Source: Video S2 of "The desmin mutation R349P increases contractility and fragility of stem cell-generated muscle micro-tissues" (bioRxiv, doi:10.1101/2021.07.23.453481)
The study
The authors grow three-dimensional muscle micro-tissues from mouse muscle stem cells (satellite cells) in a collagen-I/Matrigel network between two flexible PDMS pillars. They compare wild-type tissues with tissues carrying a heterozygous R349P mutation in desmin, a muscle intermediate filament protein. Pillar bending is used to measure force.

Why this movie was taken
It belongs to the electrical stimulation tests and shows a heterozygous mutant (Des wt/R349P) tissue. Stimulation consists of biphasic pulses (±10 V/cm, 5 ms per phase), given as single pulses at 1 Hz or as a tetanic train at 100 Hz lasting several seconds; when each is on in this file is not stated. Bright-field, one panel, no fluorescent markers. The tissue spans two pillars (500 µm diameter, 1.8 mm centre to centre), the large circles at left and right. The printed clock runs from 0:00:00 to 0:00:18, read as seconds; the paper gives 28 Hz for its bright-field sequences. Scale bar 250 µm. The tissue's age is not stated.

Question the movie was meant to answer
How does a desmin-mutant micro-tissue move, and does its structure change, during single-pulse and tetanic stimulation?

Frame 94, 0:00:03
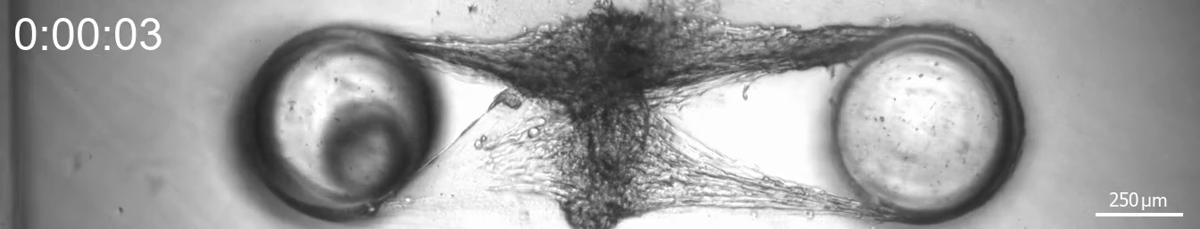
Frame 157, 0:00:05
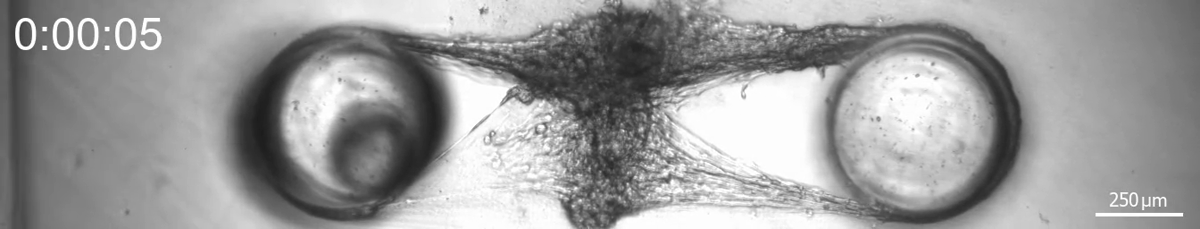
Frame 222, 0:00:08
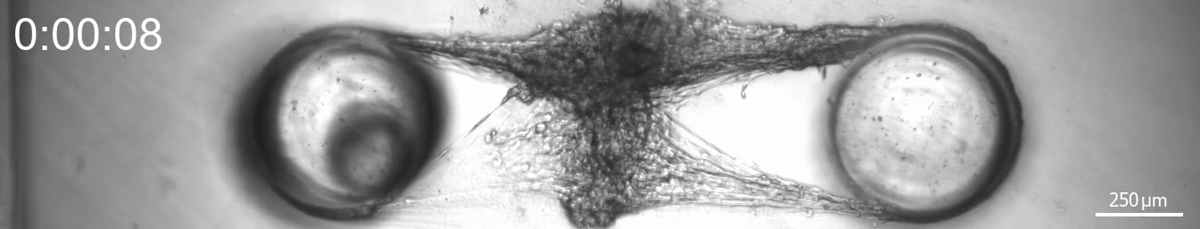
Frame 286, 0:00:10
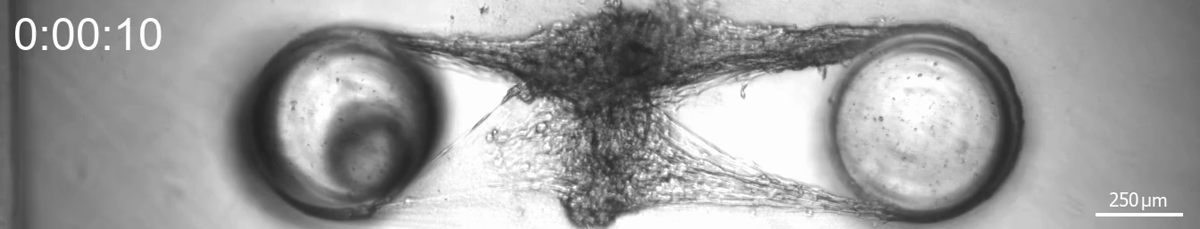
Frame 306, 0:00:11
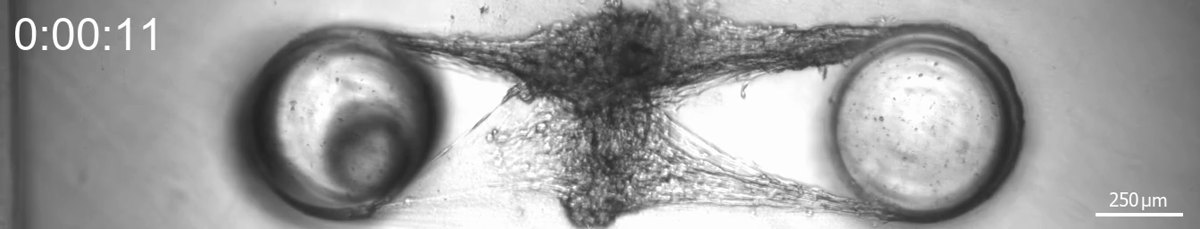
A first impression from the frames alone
The left arm yields gradually near its pillar during the tetanus, without a rupture jump. Seen: after the peak the left pillar drifts outward by about 20 µm in all, fast at first and then levelling off, while the arm's cells creep about 10 to 15 µm inward. The stretch between them must lengthen. After release the cells stay 30 to 45 µm inward, further than the pillar. In the close-ups the dark, dense part of the flank starts further from the pillar than before, leaving a longer pale neck. Known: desmin links Z-discs to each other and to the membrane, and R349P muscle is reported to be fragile under stretch. Inference: failure here may be many small slips or single-fibre breaks in one weak segment, pulled out by the stronger core, and not one tear. Matrix flow or sliding of the attachment on the pillar could look the same. The companion tissue S1 (wild-type by exclusion) sagged much less in the notes, but single tissues cannot assign this to genotype.

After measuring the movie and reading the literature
Weak left neck stretches in tetanus, stays long
During seven seconds of maximal contraction, a short piece of one mutant muscle strip beside the left post kept lengthening while the pulling force fell, and it was still about 40 µm longer nearly seven seconds after release, while the matching piece at the right post had returned to about its starting length.

What cannot be settled comes first. This is one tissue and one tetanus. Bright field cannot separate creep of matrix, slip between fibres, stretching of fatigued muscle and sliding of the wrap around the post. I tried the last by tracking patches on the post rim; the top of the left rim hardly moved, but the method may follow the pillar edge and scatters on the right, so it is inconclusive. No desmin effect can be assigned.

Both posts bend about 100 µm inward when the tetanus starts, then drift back about 20 µm, smoothly and in mirror image. No jump was found. This sag appears in the paper's Fig. 5A, and fatigue alone could give it.

The local measurement adds where length was gained. Between rest before the tetanus (frame 80) and rest after it (frame 490), the gap from the left post to the arm is longer in 47 of 47 validated patches, by a median 42 µm. In the mirror region on the right, 0 of 52 patches lengthen by more than 8 px (23 µm), and the median is near zero. Two pre-tetanus rest pairs give median changes of 1.3 px or less. The left extension lies next to the rim, and the tissue inboard of it is shortened.

The time course points to the plateau. The left neck stretched and recovered in pre-tetanus twitches. In the tetanus it was some 7 to 11 px longer near peak force, depending on the template, then almost 20 px at the end, while force fell. One result narrows the claim: the right gap also lengthened on the plateau, in 29 of 29 patches, by a median 6 px against 10 on the left. Plateau lengthening is therefore two-sided; the lasting residue is what singles out the left. That residue also fell from about 20 to 14 px after release, so it is not all permanent, and Fig. 5A suggests force nearly recovered in 5 min.

The wild-type movie returns to within 0.6 px in 6 of 6 points, after a shorter tetanus and with far thicker arms. The other mutant ruptures at onset and has no later rest state.

The first reader's observation is confirmed and sharpened. The reading as a weak end drawn out by a stronger core is supported; many small fibre breaks were not seen. The authors already report partial rupture or detachment here and thinning near pillars, and passive microtissues creep at the same place but recover. New is the timing and one-sided incomplete reversal. Tetani of several durations in matched thin arms, with marks on post and wrap, would test it.

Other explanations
1. Active non-uniformity: neck muscle fatigues faster than the core and is stretched, core relaxes slowly. For: the right gap also lengthens on the plateau and recovers; the left partly recovers. Against: 14.7 px remaining near resting force, steady between frames 435 and 490. About 0.25.

2. Sliding or partial peeling of the wrap at the left post. For: the gradient begins at the rim. Test run: left rim patches at 75-90 degrees shifted under 2 px tangentially against a 14 px residue, but patches may follow the pillar edge, and the right rim scatters up to 5-7 px. Inconclusive. About 0.2.

3. Whole-tissue fatigue alone. Explains the smooth mirror-image pillar sag; does not explain a one-sided residue. About 0.03 as sole cause; likely contributes to the sag.

4. Optical artefact (tilt, focus). The residue is between two rest states, with control changes of 1.3 px or less. About 0.02.

Lengthening of the thin lower strand may move the clump but not the 47 arm patches.

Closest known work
Nearest opened: the source preprint 10.1101/2021.07.23.453481. Same tissue; force sag plotted, partial rupture and thinning near pillars stated. Left as new: timing (after peak force), place and incomplete reversal, measured in this one tissue.

PMC7500532 (passages opened): passive step-stretched microtissues; longitudinal viscoelastic deformation mainly near the cantilever fronts, tension fully recovered, not ascribed to detachment. Same place and creep; differs in external stretch and recovery.

PMC9911700 (passages opened): a light-activated half compresses while the passive half stretches, without plastic deformation. Same strong/weak series logic; differs in fibroblast tissue, small strain, full reversal.

PMC5431221, PMC6656739, PMC7432536 (search text only): R349P fibre, myofibril and bundle mechanics. PMC6335568 (search text only): hypercontractile cardiac microtissues.

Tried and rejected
Small-patch chained tracking across twitches: forward-backward errors of tens of px, discarded. A 30 px search limit clipped arm motion; repeated with a moving window and three templates, whose disagreement near frame 105 is reported. Pre-template at x=440 after frame 105 and right point x=860 after onset lost the tissue. Small windows at x=410-460 gave some failures; replaced by 52-patch counts with forward-backward checks. Wrap-sliding test on the rim: inconclusive. S3 lower-flank matches inconsistent, unused. Lower right strands: no clear residue (mostly within 1.5 px, extremes -3.0 and +3.2). The clump as sole marker and the pale band as proof of yielding were rejected. Literature searches on necking and segment lengthening found nothing nearer.

